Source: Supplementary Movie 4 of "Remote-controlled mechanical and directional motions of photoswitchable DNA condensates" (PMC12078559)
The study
The authors build micrometre-sized condensates from branched DNA nanostructures that stick together by short single-stranded ends. Some ends carry azobenzene, which changes shape under UV or visible light and alters the binding. They test what light does to the condensates. There are no cells.

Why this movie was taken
It is one of several movies of mixed condensates in which a light-responsive DNA (Y1x7, one azobenzene near the end of each sticky end) is joined by a six-branched linker DNA (L0) to a DNA without azobenzene (Y0). Y0 gel particles serve as tracers. The matching figure was recorded at 45°C; the movie is presumably the same experiment. Single grey fluorescence panel, widefield microscope, 60× objective, sample sealed between glass plates. The bright particles should be Y0, labelled with Alexa405 and excited by the same 360–370 nm UV (3.3 mW/cm²) that switches azobenzene; the channel is not labelled. Printed clock 0.0 to 114.8 s, stated frame interval 0.2 s; scale bar 50 µm.

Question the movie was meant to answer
Do the arrangement and position of the Y0 particles change during UV irradiation, and if so, how and how fast?

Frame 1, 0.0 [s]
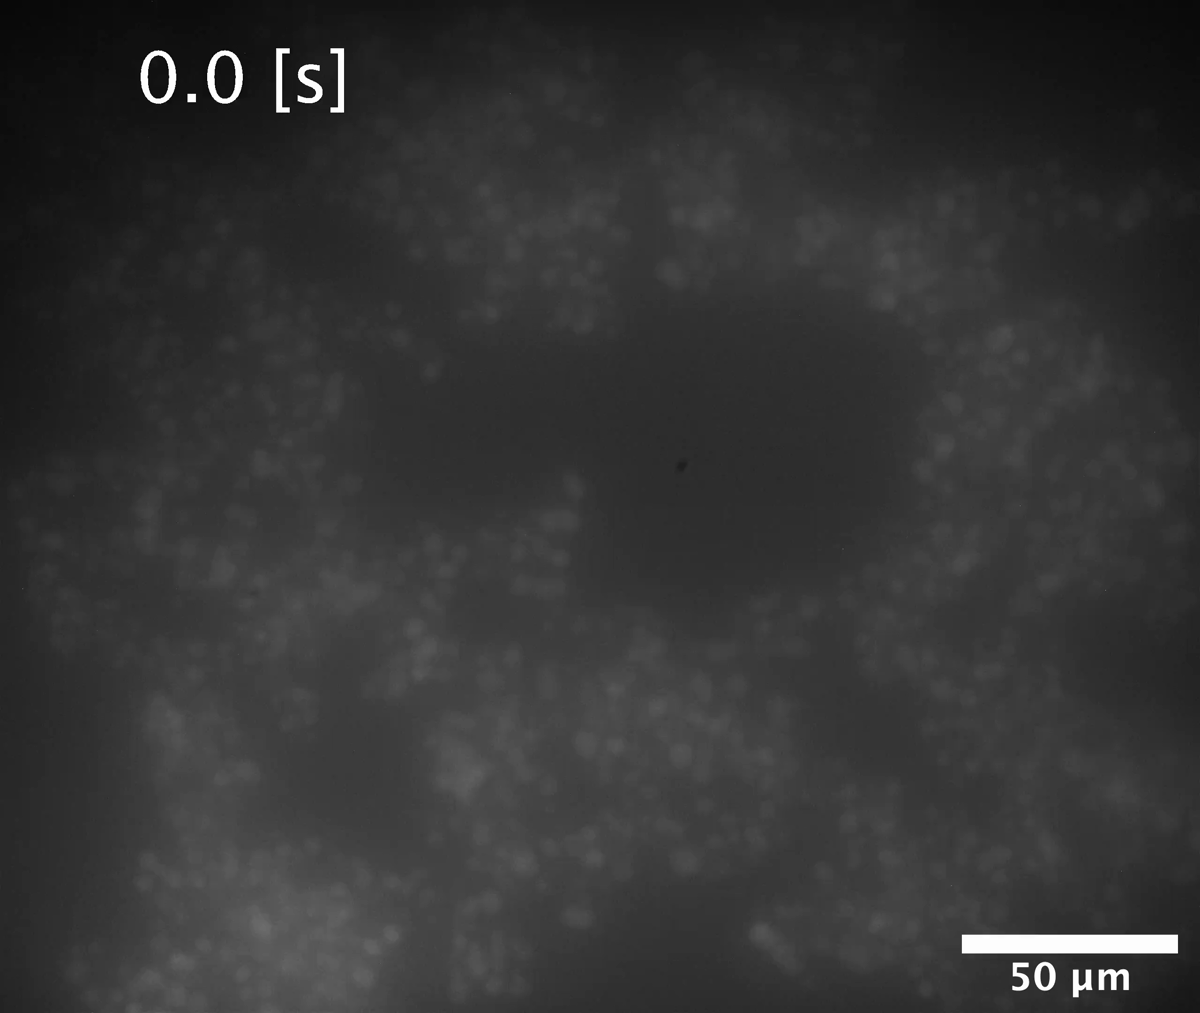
The system is a cell-free DNA gel mixture held together by base pairing. Branched nanostructures, Y0 and Y1x7, join their own kind through short sticky ends, and the six-branched linker L0 bridges the two. In Y1x7, azobenzene sits near the end of each sticky end. In other azobenzene-DNA designs, the trans form supports pairing, whereas UV-generated cis-azobenzene disrupts it and lowers the melting temperature by up to about 19°C [PMC9785685]. UV should therefore weaken Y1x7 bonds while leaving Y0 bonds intact, and near 45°C, probably close to the melting point of these ends, a small loss of binding could turn gel into a much softer gel or a liquid. Y0 particles should then report whether the surrounding material still holds them or begins to give way.

At the start, Y0 exists as discrete, roundish particles about 4–5 µm across, gathered into a branching network around particle-free regions, the largest roughly 120 µm wide. The particles touch or crowd without having merged, as expected of a gel that cannot relax into larger drops. Y1x7 is probably the unlabelled matrix holding them, but this channel cannot show whether it lies among the particles, fills the dark regions, or both. Because the imaging light is also the switching light, this frame records the onset of exposure, presumably before much azobenzene has isomerized.

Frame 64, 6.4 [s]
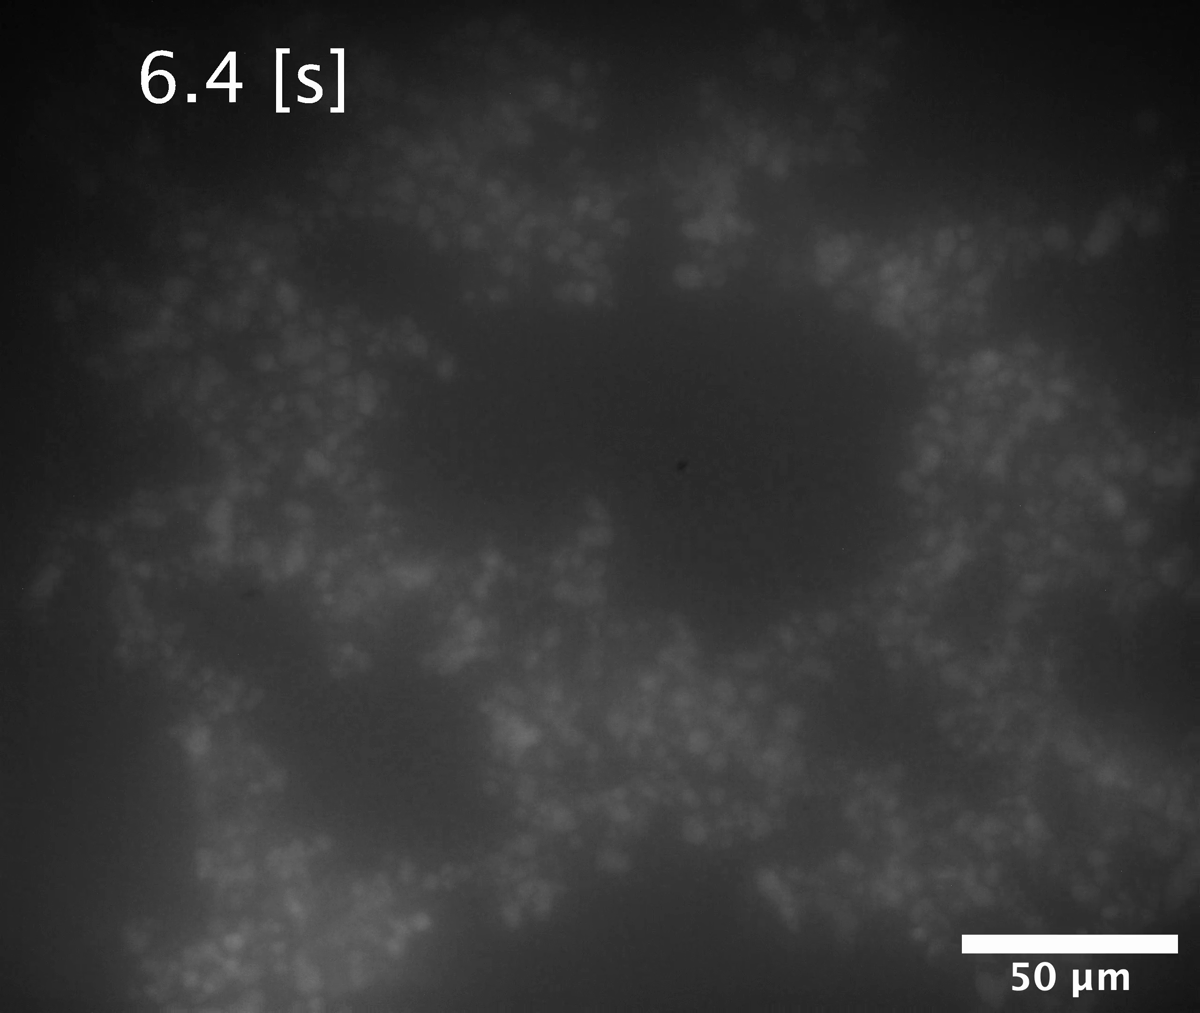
The Y0 network has begun to draw together, suggesting that UV has loosened enough Y1x7 bonds for the unlabelled matrix to yield and carry its tracers. Y0 stays still for about the first second, then starts abruptly: Y0 on the left reaches about 3 µm/s almost at once and holds that pace, and a bright cluster beside the lower-left gap travels about 15 µm in all. The short lag could be the time cis-azobenzene needs to accumulate before the matrix yields, but any UV reaching the sample before the recording is unknown.

Y0 on the left and lower sides moves inward by about 10–20 µm, some entering from beyond the field. Y0 at the right and upper right also moves inward, more slowly, by about 4–9 µm, while the edge of the top clusters facing the central gap shifts 3–6 µm away from it. Convergence from opposite sides rules out simple stage drift. Neighbours largely travel together, as if still linked. The lower-left gap widens and opens into the neighbouring one as the strand between them parts, while the central gap persists.

The Y0 particles stay discrete, consistent with intact Y0 bonds. Interfacial tension in the softened matrix probably supplies the pull, though light-driven flow in the surrounding fluid could contribute; this channel cannot separate them.

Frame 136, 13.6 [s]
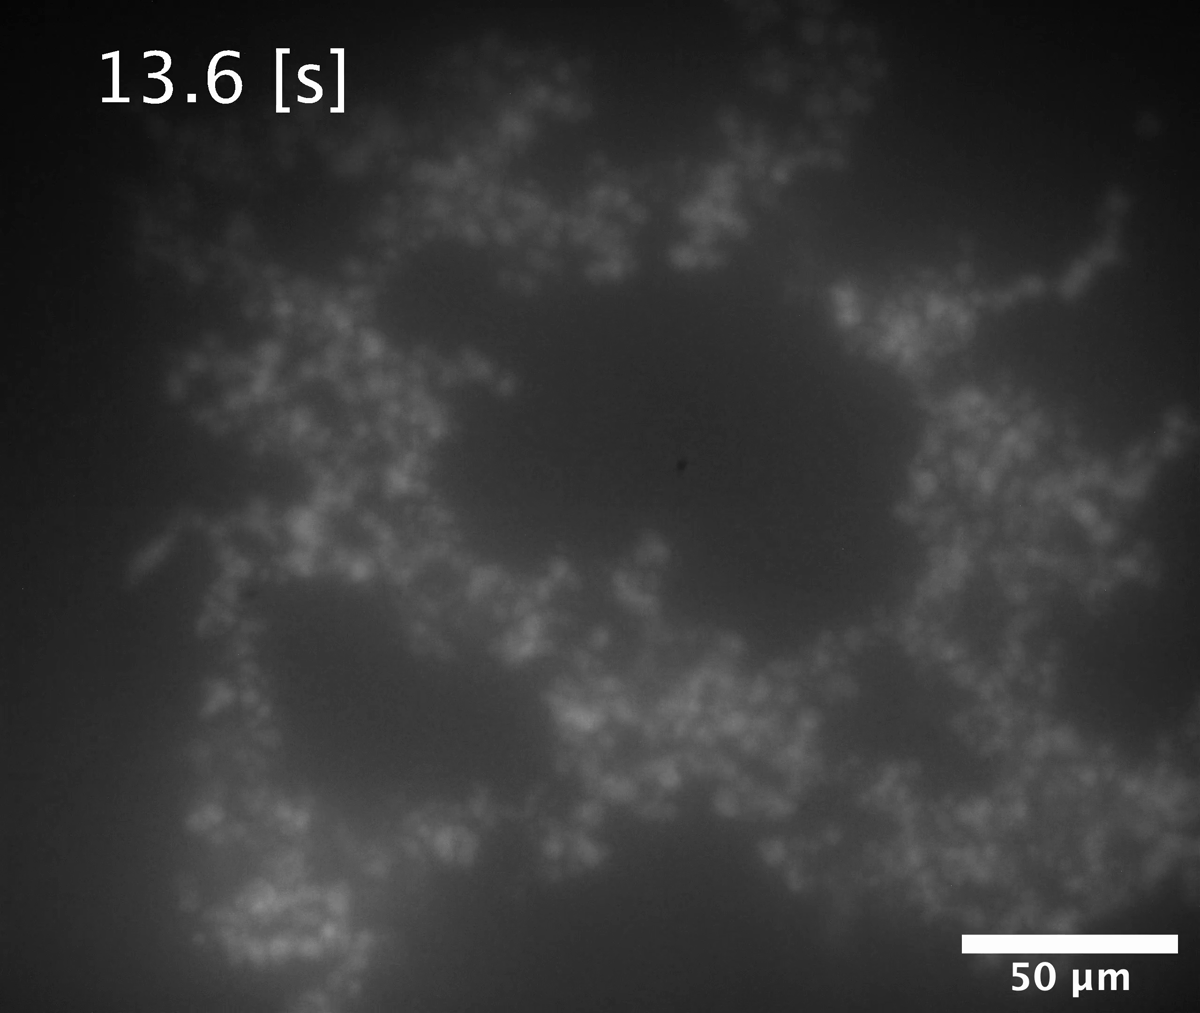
The network keeps contracting from several sides at once, as expected if UV has softened the Y1x7 matrix while Y0 stays solid. Y0 at the left edge travels inward about 24–28 µm at a steady 3–4 µm/s, and Y0 along the lower edge about 10–24 µm. Y0 at the right and upper right continues inward more slowly, roughly 5–14 µm. This convergence favours contraction over one-way flow, though recirculating flow remains possible. The clusters at the top follow least, moving only about 2–8 µm and partly outward, so the space between them and the upper-right mass widens.

The central gap narrows, mainly from its left side, but stays open. Clusters become more compact, while strands at the left and upper right draw out to one or two particles wide, probably under tension between clumps. At lower left, Y0 forms a ring about 30 µm across, perhaps around unlabelled Y1x7 or just fluid. Individual particles remain distinguishable, without clear fusion, so Y0 rearranges rather than melts.

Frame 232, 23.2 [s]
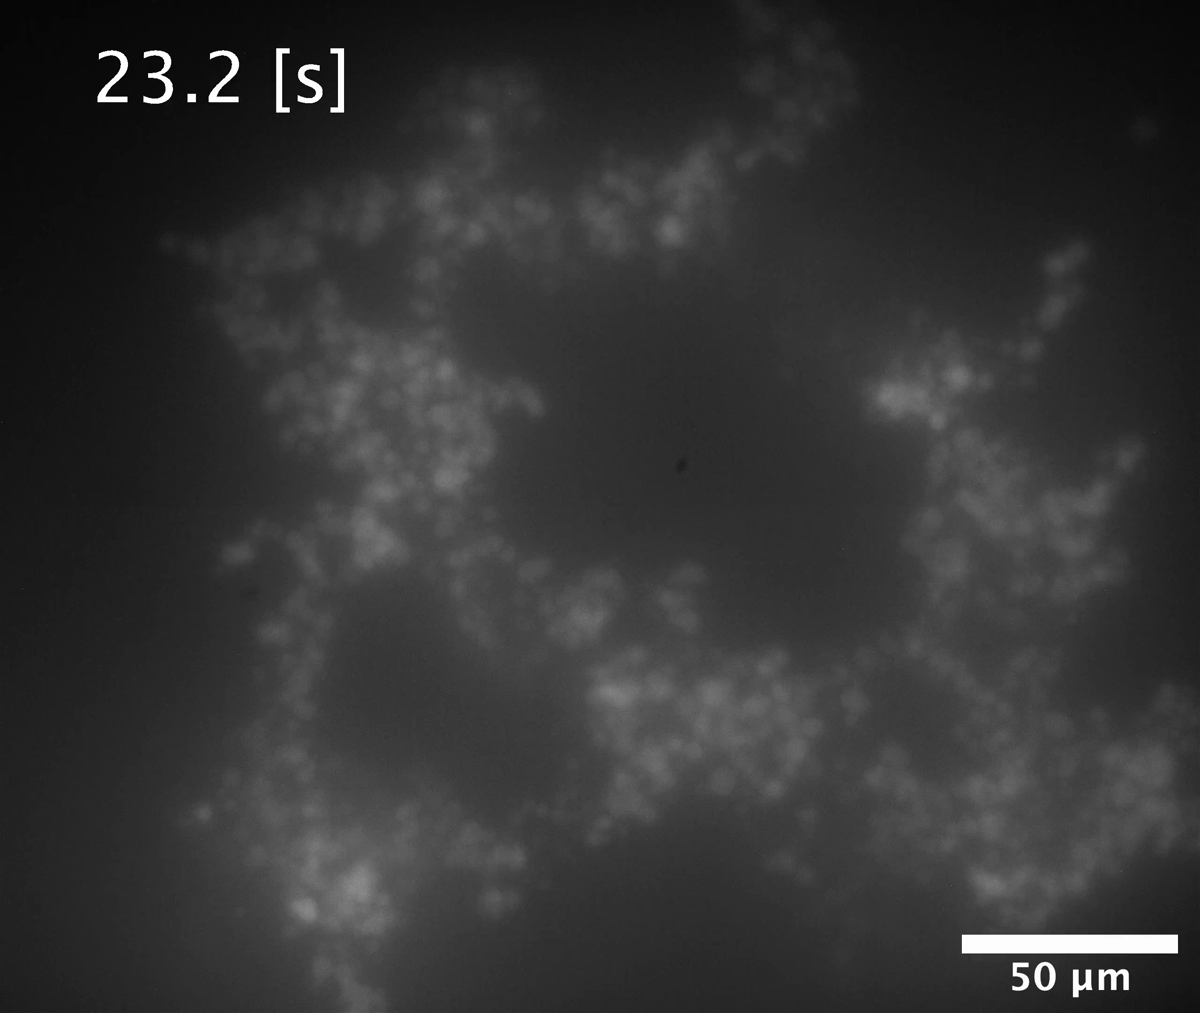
The contraction is becoming local and slower: each arm of the network shortens toward its own dense clump, as expected if interfacial tension in a UV-softened Y1x7 matrix is reeling in Y0. The left mass compacts, its outer edge advancing about 20 µm while the edge facing the central gap moves only about 10 µm. The upper-right cluster travels roughly 20 µm onto the right mass. The top clusters, which followed least before, now shift sideways and join into a band. The opening between the band and the upper-right cluster grows from about 30 to 50 µm, so the central gap persists with a wider breach. Opposite motions on its two sides argue against uniform drift.

On the left, Y0 slows from about 3 to near 1 µm/s within the interval, while the upper-right cluster keeps about 2 µm/s. The fast phase of contraction therefore ends on one side first, perhaps because its arms have shortened or its Y0 is crowding. The lower-left Y0 ring collapses into a compact clump, so whatever filled it was deformable or could drain. Y0 particles crowd yet stay distinguishable, consistent with still-solid gels in a yielding matrix, which itself remains unseen.

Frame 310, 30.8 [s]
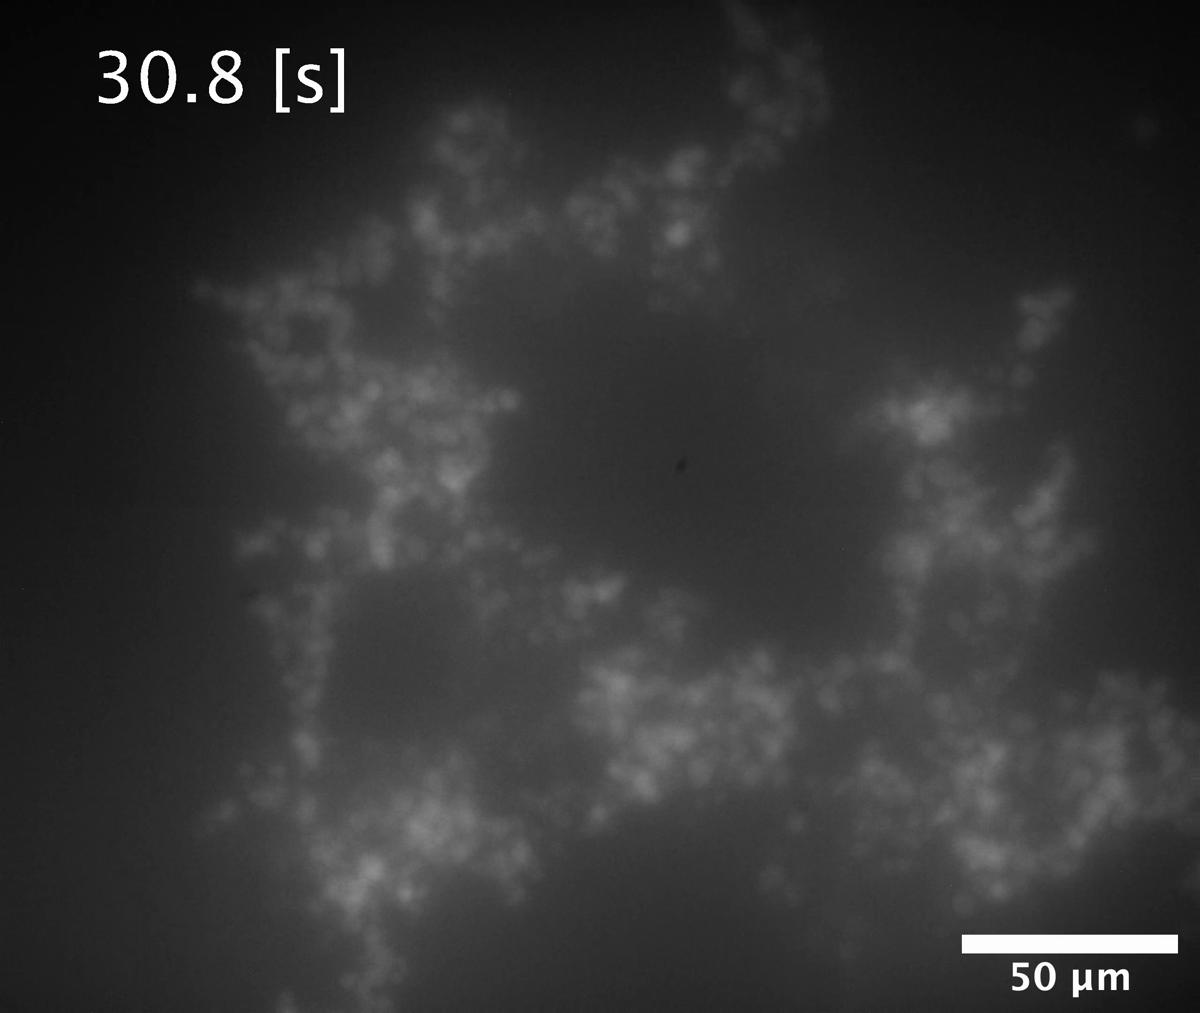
The network keeps shortening its free arms while its interior barely moves, as expected if interfacial tension in the softened Y1x7 matrix pulls hardest on thin, unanchored ends. Y0 tips at the left and right travel about 11–14 µm inward, near 1.5 µm/s, and typical Y0 now moves at only about half the speed of the first 13 s. The left mass shrinks toward its own centre: its outer edge advances while the short spur facing the central gap retracts about 6 µm the other way. The bright upper-right cluster likewise backs away from the gap by about 5 µm as Y0 below it edges inward. Such opposing movements favour local retraction over a single inward flow.

The central gap therefore barely changes, and its breach stays near 50 µm. Below the right mass, Y0 thins into a narrow strand toward the lower network, probably stretched between clumps. The lower-left gap shrinks as Y0 beneath it rises. Particles remain distinguishable where in focus; blurring and brightening of the upper-right cluster probably reflects stacking in depth, so it is not evidence of Y0 fusion.

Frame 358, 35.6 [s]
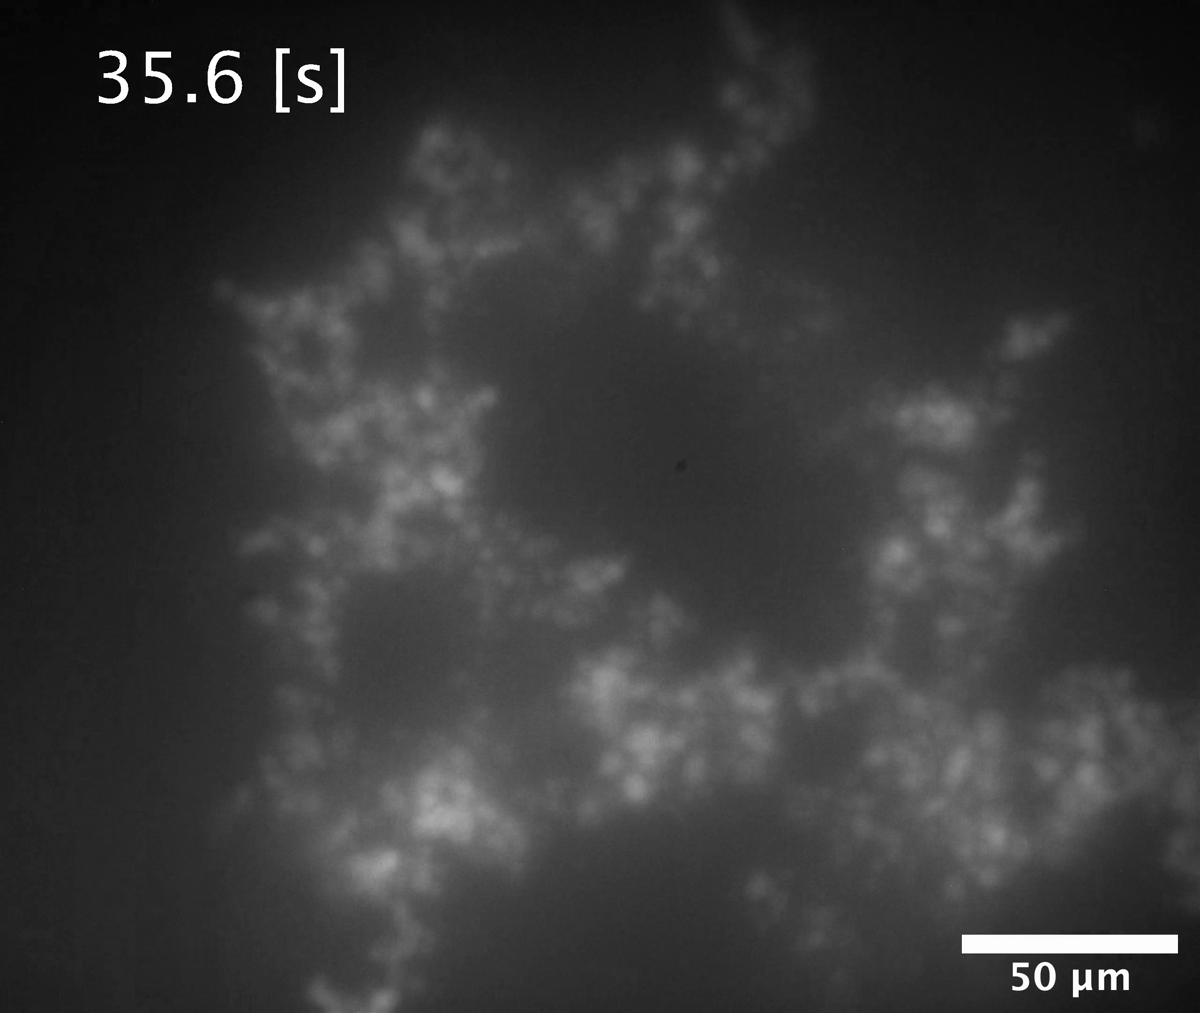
The network continues to coarsen into clumps, with some free ends slowing further, as if those arms are approaching the dense Y0 they retract into. The left tip advances about 5 µm, near 1 µm/s instead of about 1.5, while the outer right arm folds inward by about 7–8 µm, still near 1.5 µm/s. Typical Y0 holds a steady 0.7–0.8 µm/s, so the slowing is confined to some ends. It may reflect jamming of solid Y0 or weaker driving as curvature falls; it need not mean the Y1x7 matrix has rehardened.

The spur of the left mass withdraws another 5 µm from the central gap as Y0 on the opposite side edges in, so the gap shifts more than it closes. Beneath the top clumps, Y0 now trails into the breach, though the faintest particles may have come into focus from another depth. The strand left of the lower-left gap thins and becomes patchy, while Y0 below packs into a denser clump. The upper-right cluster again resolves into separate grains, supporting stacking rather than fusion.

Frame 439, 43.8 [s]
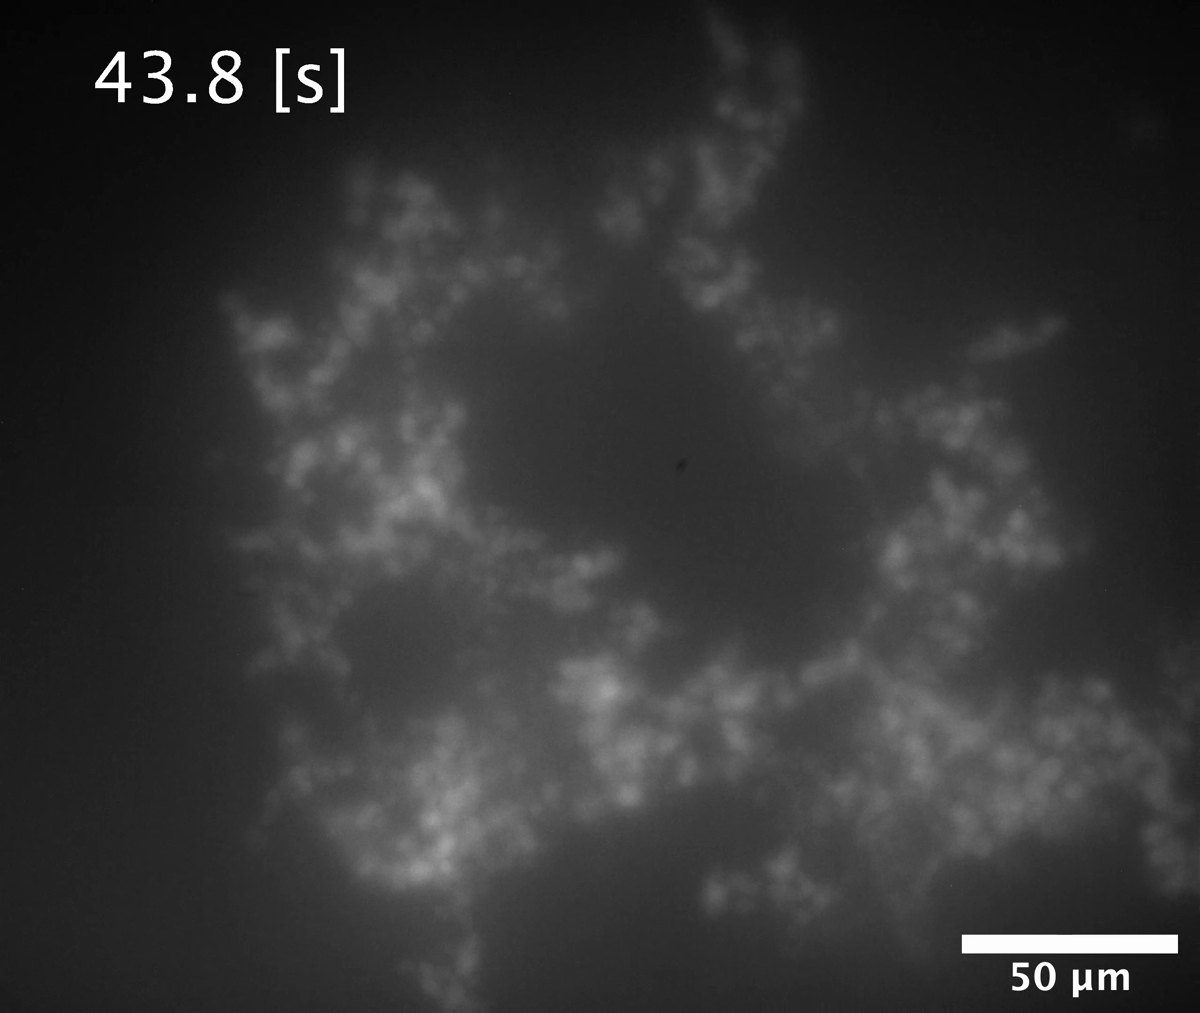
The top band is dividing into two arms that retract in different directions, so the Y1x7 matrix presumably still yields. The top-left Y0 clump moves about 16 µm down and outward, near 2 µm/s, toward the left mass. The other top arm shifts several µm the opposite way, and the weak link between them is lost. The upper-right cluster also drifts about 4–8 µm outward, so Y0 hardly converges on any common centre here. This divergence fits competing pulls from neighbouring clumps better than one common flow.

The second top arm now sends Y0 across the breach to the right mass, nearly closing it with faint particles; some of this gain may be Y0 rising into focus. Bridges therefore form as well as break, while the central gap persists and its left spur withdraws another 7 µm.

A small Y0 loop at the upper left opens into a V, and the patchy strand beside the lower-left gap parts. Y0 grains remain distinct throughout, so contacts between particles rearrange without visible fusion.

